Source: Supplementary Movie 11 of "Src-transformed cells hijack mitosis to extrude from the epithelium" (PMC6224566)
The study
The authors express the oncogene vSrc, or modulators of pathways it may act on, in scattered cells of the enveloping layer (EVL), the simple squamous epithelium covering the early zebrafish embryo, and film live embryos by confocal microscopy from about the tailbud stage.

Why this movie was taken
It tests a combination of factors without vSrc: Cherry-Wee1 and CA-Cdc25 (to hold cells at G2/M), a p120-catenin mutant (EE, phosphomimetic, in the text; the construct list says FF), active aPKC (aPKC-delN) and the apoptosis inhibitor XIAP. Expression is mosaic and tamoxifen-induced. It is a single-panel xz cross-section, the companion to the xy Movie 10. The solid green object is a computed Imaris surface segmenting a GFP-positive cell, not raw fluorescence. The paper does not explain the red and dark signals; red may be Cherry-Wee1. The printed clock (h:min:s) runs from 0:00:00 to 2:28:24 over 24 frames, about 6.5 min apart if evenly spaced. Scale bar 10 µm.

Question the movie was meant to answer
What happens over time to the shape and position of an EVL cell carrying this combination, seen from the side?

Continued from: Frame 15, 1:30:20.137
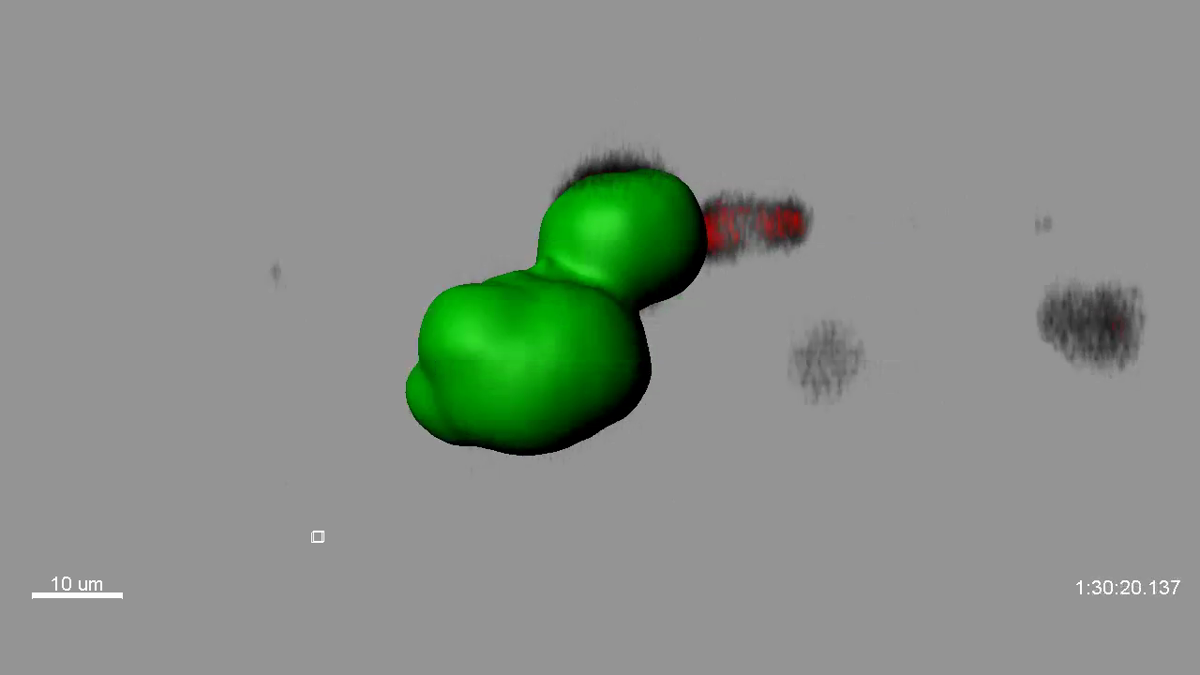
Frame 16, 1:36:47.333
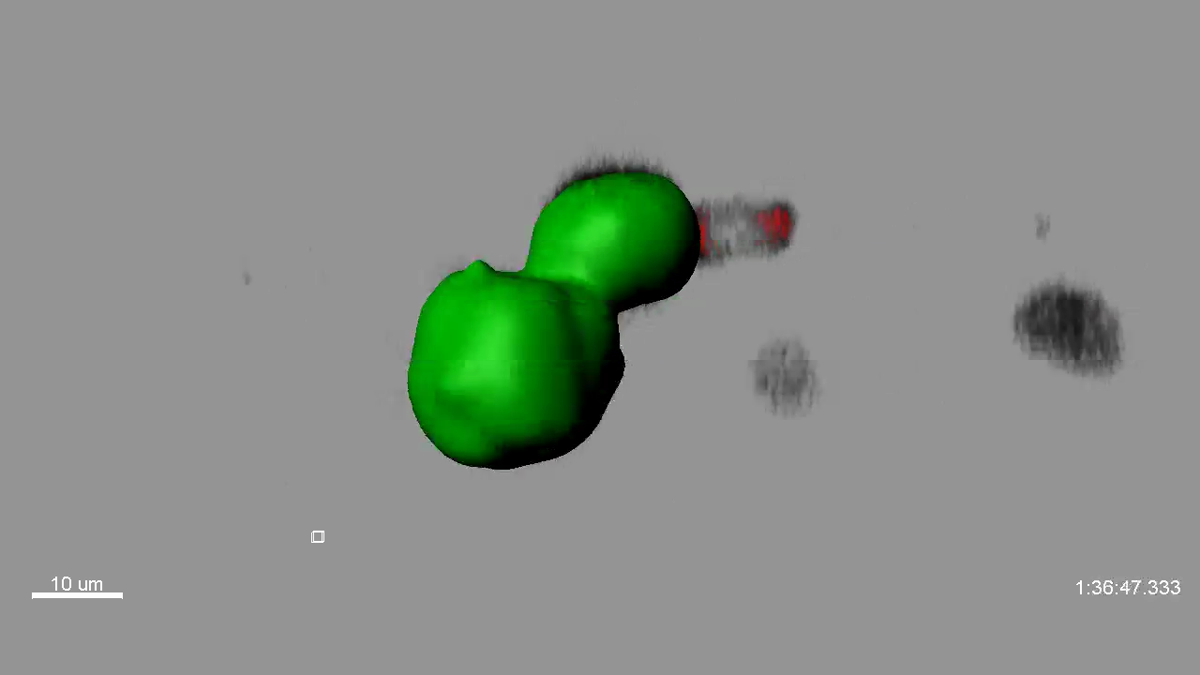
The basal body is rounding up while still joined to the apical dome, so the cell has neither parted nor rounded as a whole. That body changes from about 27 by 20 µm to 24 by 22 µm, and total height rises slightly to about 33 µm. Most of the narrowing is on the side toward the Cherry-positive structure, where the flank retracts about 3 µm. The bulge at the opposite end has been absorbed, as a retracting bleb would be. Cortical tension in the basal part could explain both.

The neck, about 11 µm, is barely narrower, so constriction is slow. Face-on the Cherry-rich nucleus still occupies the dome inside a thin rim of cytoplasm, but it has dimmed again.

The dome shifts only about 1 µm while the faint labelled cells around it move 4 to 5 µm. It is therefore no longer travelling with them and may be held by something stationary, so its unchanged level need not mean anchorage in the moving tissue. The basal body's centre moves only 1 to 2 µm in this step, perhaps restrained by the neck. The Cherry-positive structure still follows the dome. Its apparent fading in the middle reflects its form, for face-on it is now a thin, bent strip.

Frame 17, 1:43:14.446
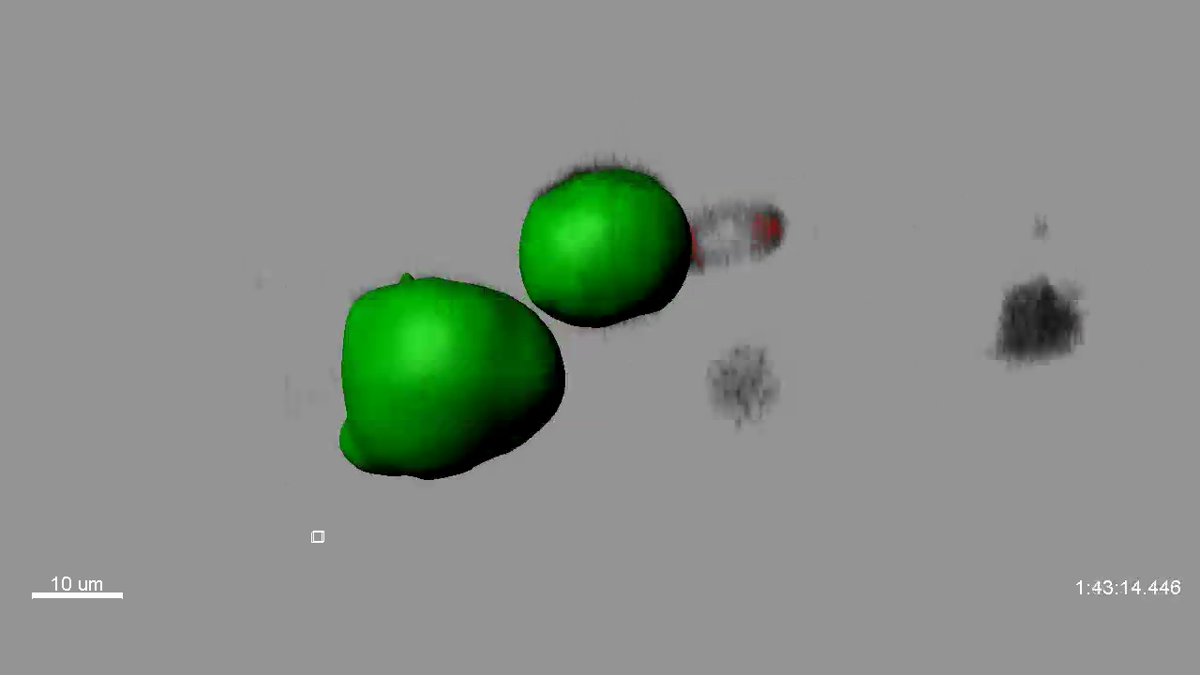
The cell breaks in two. The neck, about 11 µm wide one frame earlier, is gone, although the bodies remain almost touching and a tether too thin or dim for the surface could still join them. Neck closure was therefore fast at the end.

This is best read as scission of one cell into unequal parts. Face-on, a single GFP-bright cell gave rise to both bodies, and the Cherry-rich part is the apical one, which held the only Cherry-filled nucleus. Its Cherry now fills it almost evenly and has dimmed again, as if the nuclear envelope had given way. The basal body shows no Cherry-positive nucleus, so cytokinesis into two nucleated daughters is unlikely, though a DNA marker would be needed to exclude it.

The basal body moves about 7 µm away, against 1 µm for the apical one. The nearer patch moves about 5 µm the same way and face-on other faint cells do too, so surrounding tissue probably carries the basal body once it is released.

The apical body measures about 19 by 18 µm and keeps its level, so it has rounded in place. The basal body broadens toward it, with a small bulge at its far end. The Cherry-positive structure stays beside the apical body.

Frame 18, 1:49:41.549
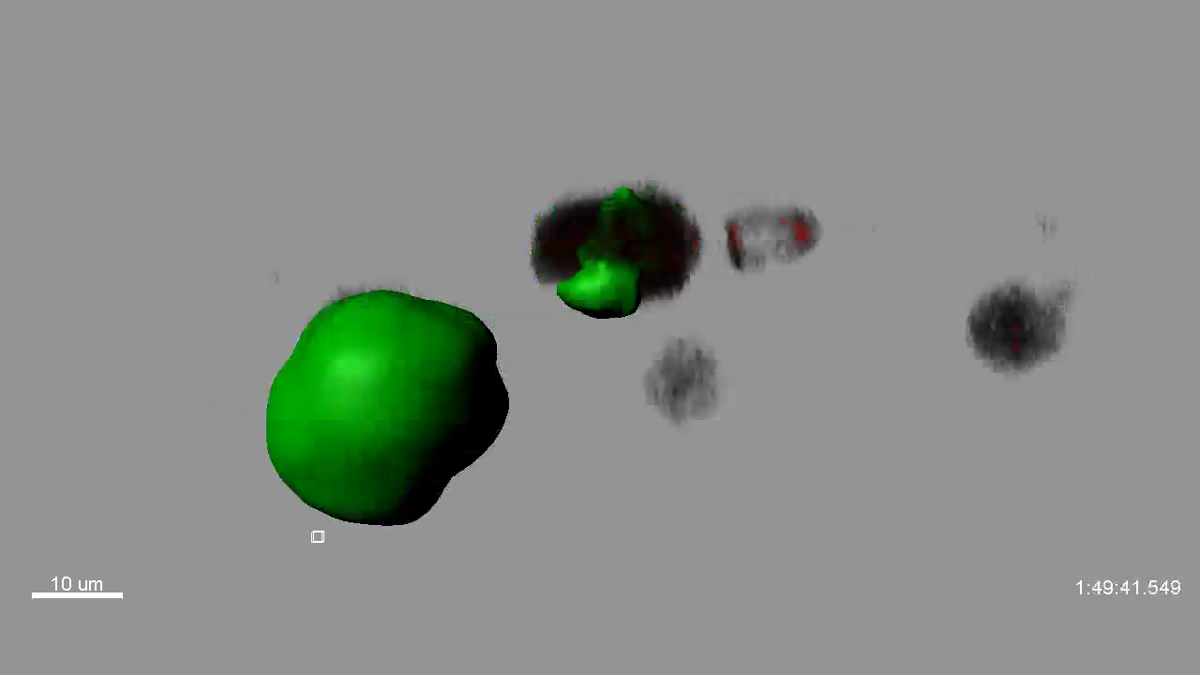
The apical body is probably rupturing. Its computed surface collapses to a small irregular remnant, exposing dark, faintly Cherry-tinged signal about 19 µm wide in the same place. Face-on it has lost more than half of both its Cherry and its GFP in about six minutes, while the basal body keeps its brightness. Loss of two unrelated proteins together, from one body only, points to a leaking membrane rather than bleaching or a slip of the segmentation. The dark signal above the flat face is thus confirmed as Cherry belonging to this body. Lysis despite XIAP would be caspase-independent, but no death marker is shown. The apical body has not risen.

The basal body moves about 8 µm away, opening a gap of 8 to 9 µm with no visible tether, and the nearer patch moves 5 to 7 µm the same way. The two parts of the cell now have different fates: the nuclear part fails while the cytoplasmic part survives. Its surface looks larger, about 27 by 26 µm, but face-on it spans only 21 to 22 µm, so the enlargement is probably a perspective effect.

The Cherry-positive structure also parts from the apical body. Its hollow look comes from seeing a thin, bent strip from the side, so it is a remnant or thin cell, not a process of this one.

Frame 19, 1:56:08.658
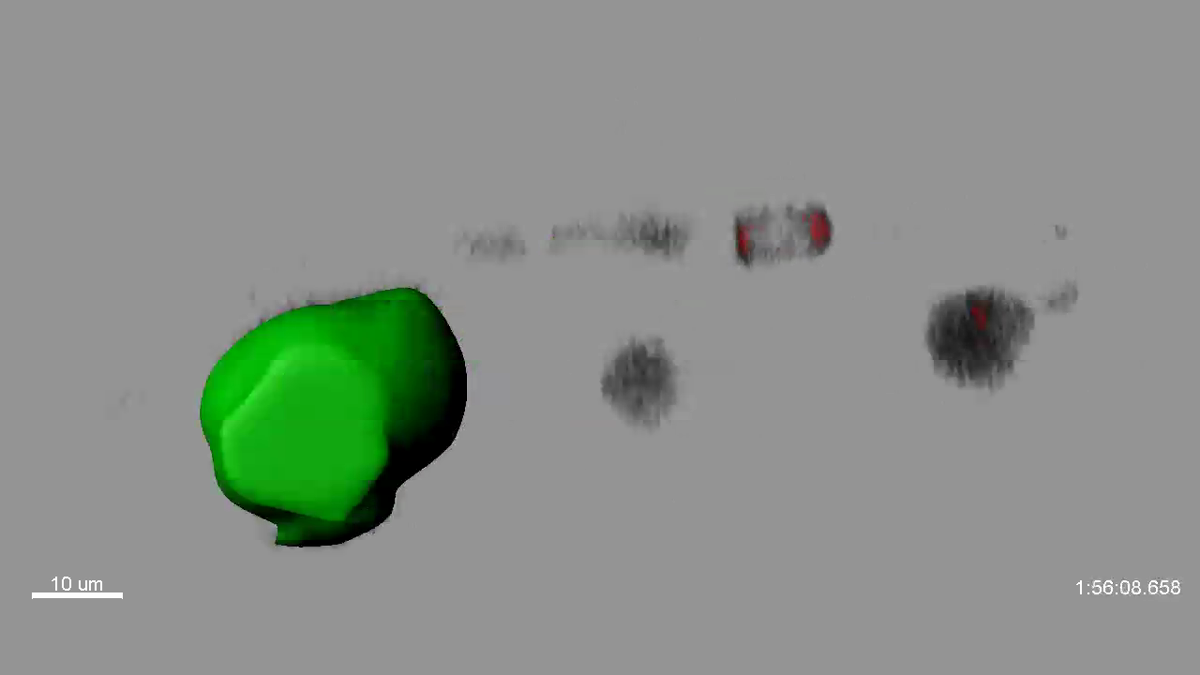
The apical body has emptied in place, leaving a flattened ghost. Its GFP surface and most of the dark Cherry signal that filled it are lost, and faint flat bands about 5 µm thick lie at its level. Face-on, a faint round patch as wide as the former body, about 18 µm, remains at exactly its position, with a smaller patch beside it. Cherry and GFP have both fallen close to background. Lysis with residue left behind therefore fits; departure from the imaged slab or sudden extrusion does not, and the bands need not be neighbours spreading in. What opened the membrane is not shown. Mechanical rupture after scission and necrosis are both possible, while apoptosis is less expected with XIAP present.

The basal body moves another 6 µm or so, and both patches move 4 to 5 µm the same way, as do faint labelled cells seen face-on. The basal body is therefore travelling with surrounding cells, while the ghost and the Cherry-positive strip stay nearly still. The ghost and strip may thus be stuck to something outside the moving tissue, or to a layer that slides past it. The basal body's flat facet marks the edge of the imaged volume, so its apparent growth is unreliable.

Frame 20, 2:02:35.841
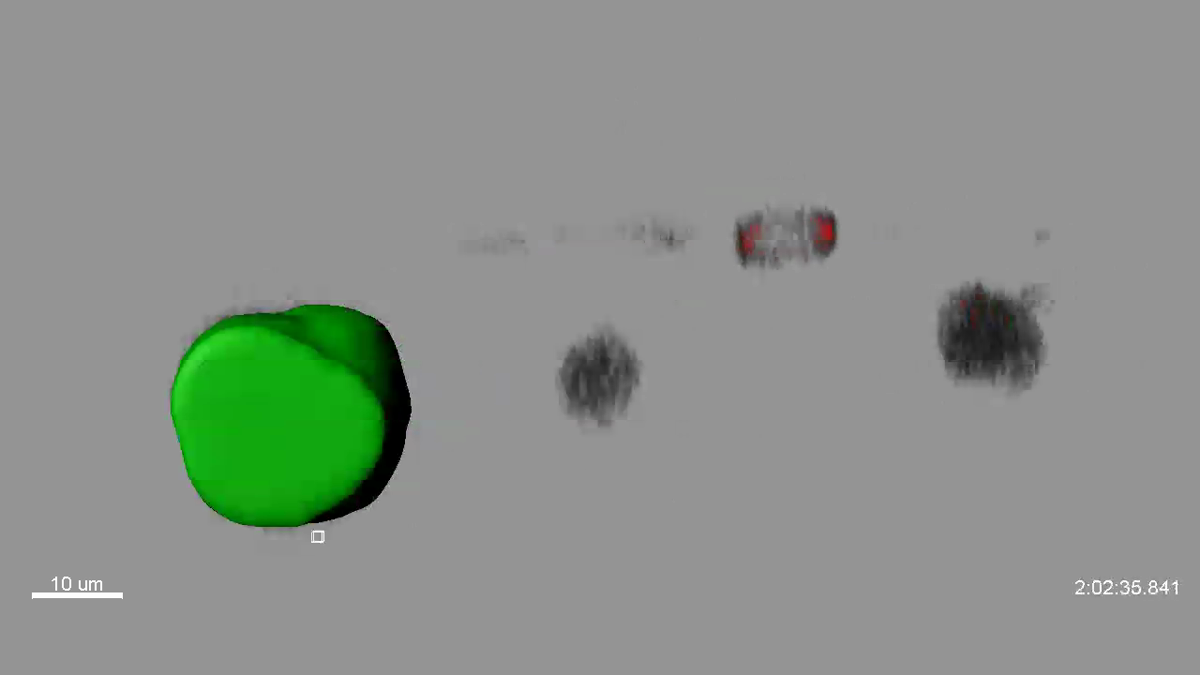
The apical body does not return, and its ghost is dissolving. The faint bands left at its level stay in place but lose about 70 per cent of their remaining signal in this step, as the last Cherry would if it diffused out of a ruptured body. Neighbours spreading in to close the gap could carry too little label to be seen. No cell is seen above this level.

The basal body and the nearer patch both move about 4.5 µm away from the Cherry-positive strip, keeping their spacing, and other faint labelled cells seen face-on move 4 to 5 µm with them. This shared drift fits tissue movement better than crawling by the basal body. The farther patch drifts about 1 µm the opposite way; it is the small GFP-bright body without a distinct nucleus, and may be a loose fragment rather than part of that tissue. The basal body's flat facet widens from about 18 to 23 µm as it crosses the edge of the imaged volume, so its smaller outline need not mean contraction.

The Cherry-positive strip holds its position and shape, so it does not share the tissue's drift either.

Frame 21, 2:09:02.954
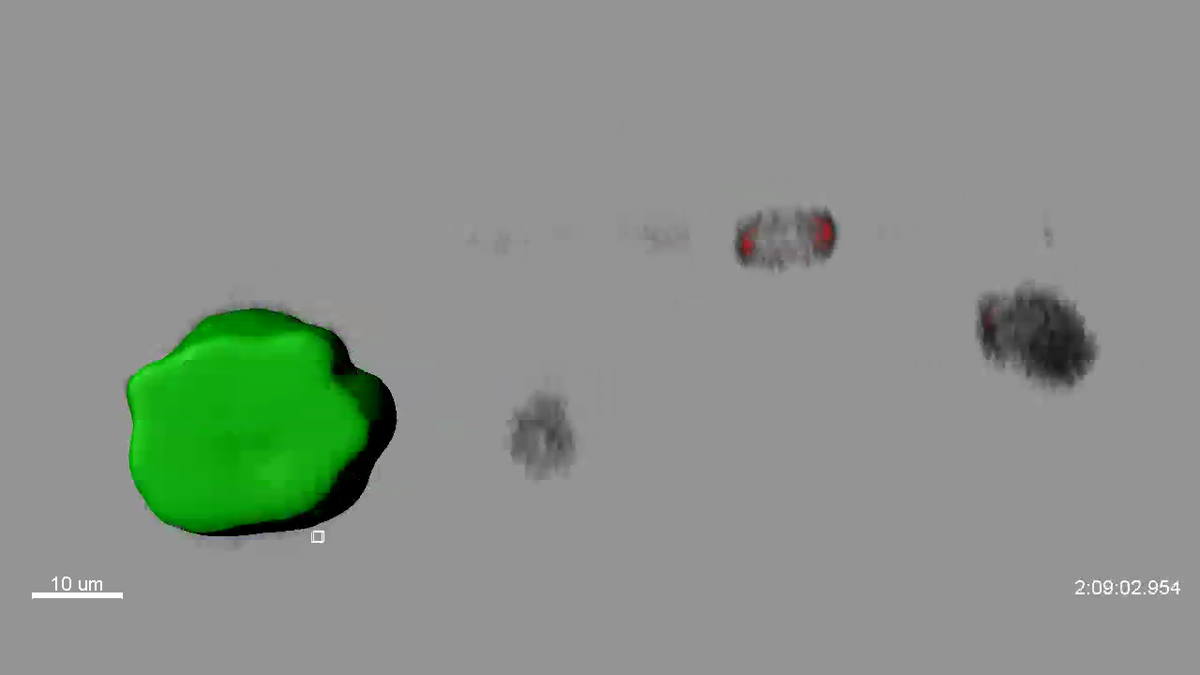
The surviving basal body keeps moving with its faint neighbours while the imaged volume cuts into it. In section its outline turns from smooth to lobed, with a corner at its far side and a rounded bulge toward the nearer patch. These could be blebs, but its clipped facet widens from about 23 to 27 µm, and face-on the rest of its outline stays smooth. A changing cut is therefore the likelier cause, and crawling protrusions are not shown.

The body's centre moves 3 to 4 µm. The nearer patch moves about 6 µm the same way, sinks about 6.5 µm, dims and looks hollow. Face-on, that nucleus belongs to a faint cell that is being cut off by the same edge of the volume, so its dimming need not be biological, while its sinking could mean that the tissue slopes away there. The farther patch, a GFP-bright body without a distinct nucleus, elongates and travels about 5 µm the opposite way. It alone departs from the common drift, which suggests a loose body or an independently moving cell.

The ghost of the apical body fades further, the apical body does not return, and the Cherry-positive strip keeps its place and shape.

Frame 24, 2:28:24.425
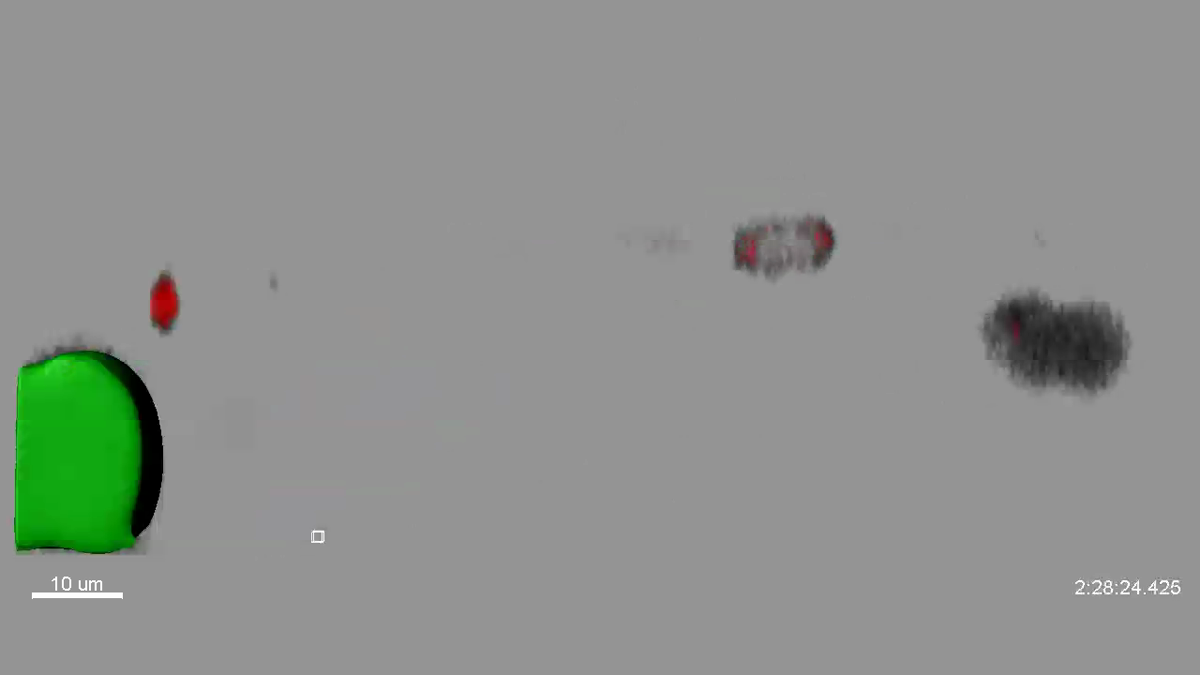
The surviving basal body is carried away from the site where the apical body was lost, together with faint labelled cells. Its near edge retreats about 25 µm in section in 19 minutes and the body sinks 4 to 5 µm. Face-on the retreat is about 19 µm, close to the 17 µm travelled by neighbouring cells, so tissue drift accounts for most of it and active migration is not needed. The body is cut off at two edges of the imaged volume, so its final size and shape are unreliable; a pit seen at 2:21:57 lies in the cut face.

The nearer patch disappears as its cell slips past the edge of the field. The farther patch elongates to about 16 µm with two lobes, too briefly to call division. A small Cherry-positive body appears above the travelling one in section. Face-on it is also GFP-positive, lies tens of micrometres away and is just entering the field, so it is not a fragment shed here.

The Cherry-positive strip and the last trace of the ghost do not move. I treated them too firmly as marking the sheet: the cells drifting at greater depth could belong to it instead, leaving the lysed body and strip outside. If the view is inverted, the sides of exit reverse as well. Splitting and separation are shown, but not the direction of exit.

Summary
The enveloping layer stays sealed while adhesion, polarity and cortical tension hold its squamous cells flat. Here a mosaic cell carries modulators aimed at the cell cycle, adhesion, polarity and apoptosis, without vSrc. For about an hour it changed slowly, narrowing in section from 36 to about 33 µm and thickening from 17 to 19 µm. It tilted at 1:10:58, and by 1:17:25 it had contracted to 28 µm wide and deepened to 29 µm.

From 1:23:53 to 1:36:47 it formed two bodies joined by a neck, which parted at 1:43:14. The face-on companion movie shows that both came from one cell with one Cherry-filled nucleus. The smaller body, which kept that nucleus, stayed in place, lost most of its Cherry and GFP by 1:49:41 and was a fading ghost by 1:56:08. The larger, without a Cherry-positive nucleus, stayed bright and drifted off with faint labelled cells until the imaged volume cut it off. Rising cortical tension and weakened attachment probably drove the split, but neither was imaged.

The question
Largely, for shape. The cell loses its flattened form slowly up to 1:04:31, then abruptly between 1:10:58 and 1:17:25. It does not round as one sphere but splits, one part above the other, into a nuclear and a cytoplasmic body. This resembles the authors' vSrc section movie, where parts of a cell end on opposite sides of the actin-labelled layer.

For position, the answer is partial. The two parts separate in depth, as in an apico-basal split, but the sheet is not visible here, so which part left it, and toward which side, is not established; an inverted view would reverse the reading. The larger body's later travel is mostly shared tissue drift. Sufficiency cannot be judged from one cell. In the authors' companion movie with the G2/M pair, mutant p120 and Anillin-GFP, listed without aPKC or XIAP, a cell also contracts and breaks into a nuclear and a cytoplasmic part, so these two factors may not be needed for break-up itself.

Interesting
1. The cell splits unevenly around its nucleus. I am confident that one cell gave both bodies and that the Cherry-filled nucleus went to the smaller. This favours scission of a large cytoplasmic bleb over division. Histone and membrane markers would show whether the larger body has any DNA and whether a contractile ring cuts the neck.

2. The nuclear body probably lyses within about 13 minutes of parting, despite XIAP: Cherry and GFP fall together in place, leaving a ghost, while the other body keeps both. Confidence in membrane rupture is moderate; its cause is unknown. A membrane-integrity dye and a caspase reporter would separate mechanical rupture, necrosis and apoptosis.

3. The smaller body stops sharing the tissue's drift of about 4 µm per frame before it is cut off, whereas the larger resumes it. Pulling between a held part and a moving part could help to break the neck; this is a guess. A membrane label for the whole layer would show which part is held, and by what. The Cherry-positive strip beside it, at first a broad patch, shrinks and then stays equally still; it is probably a piece of another mosaic cell.

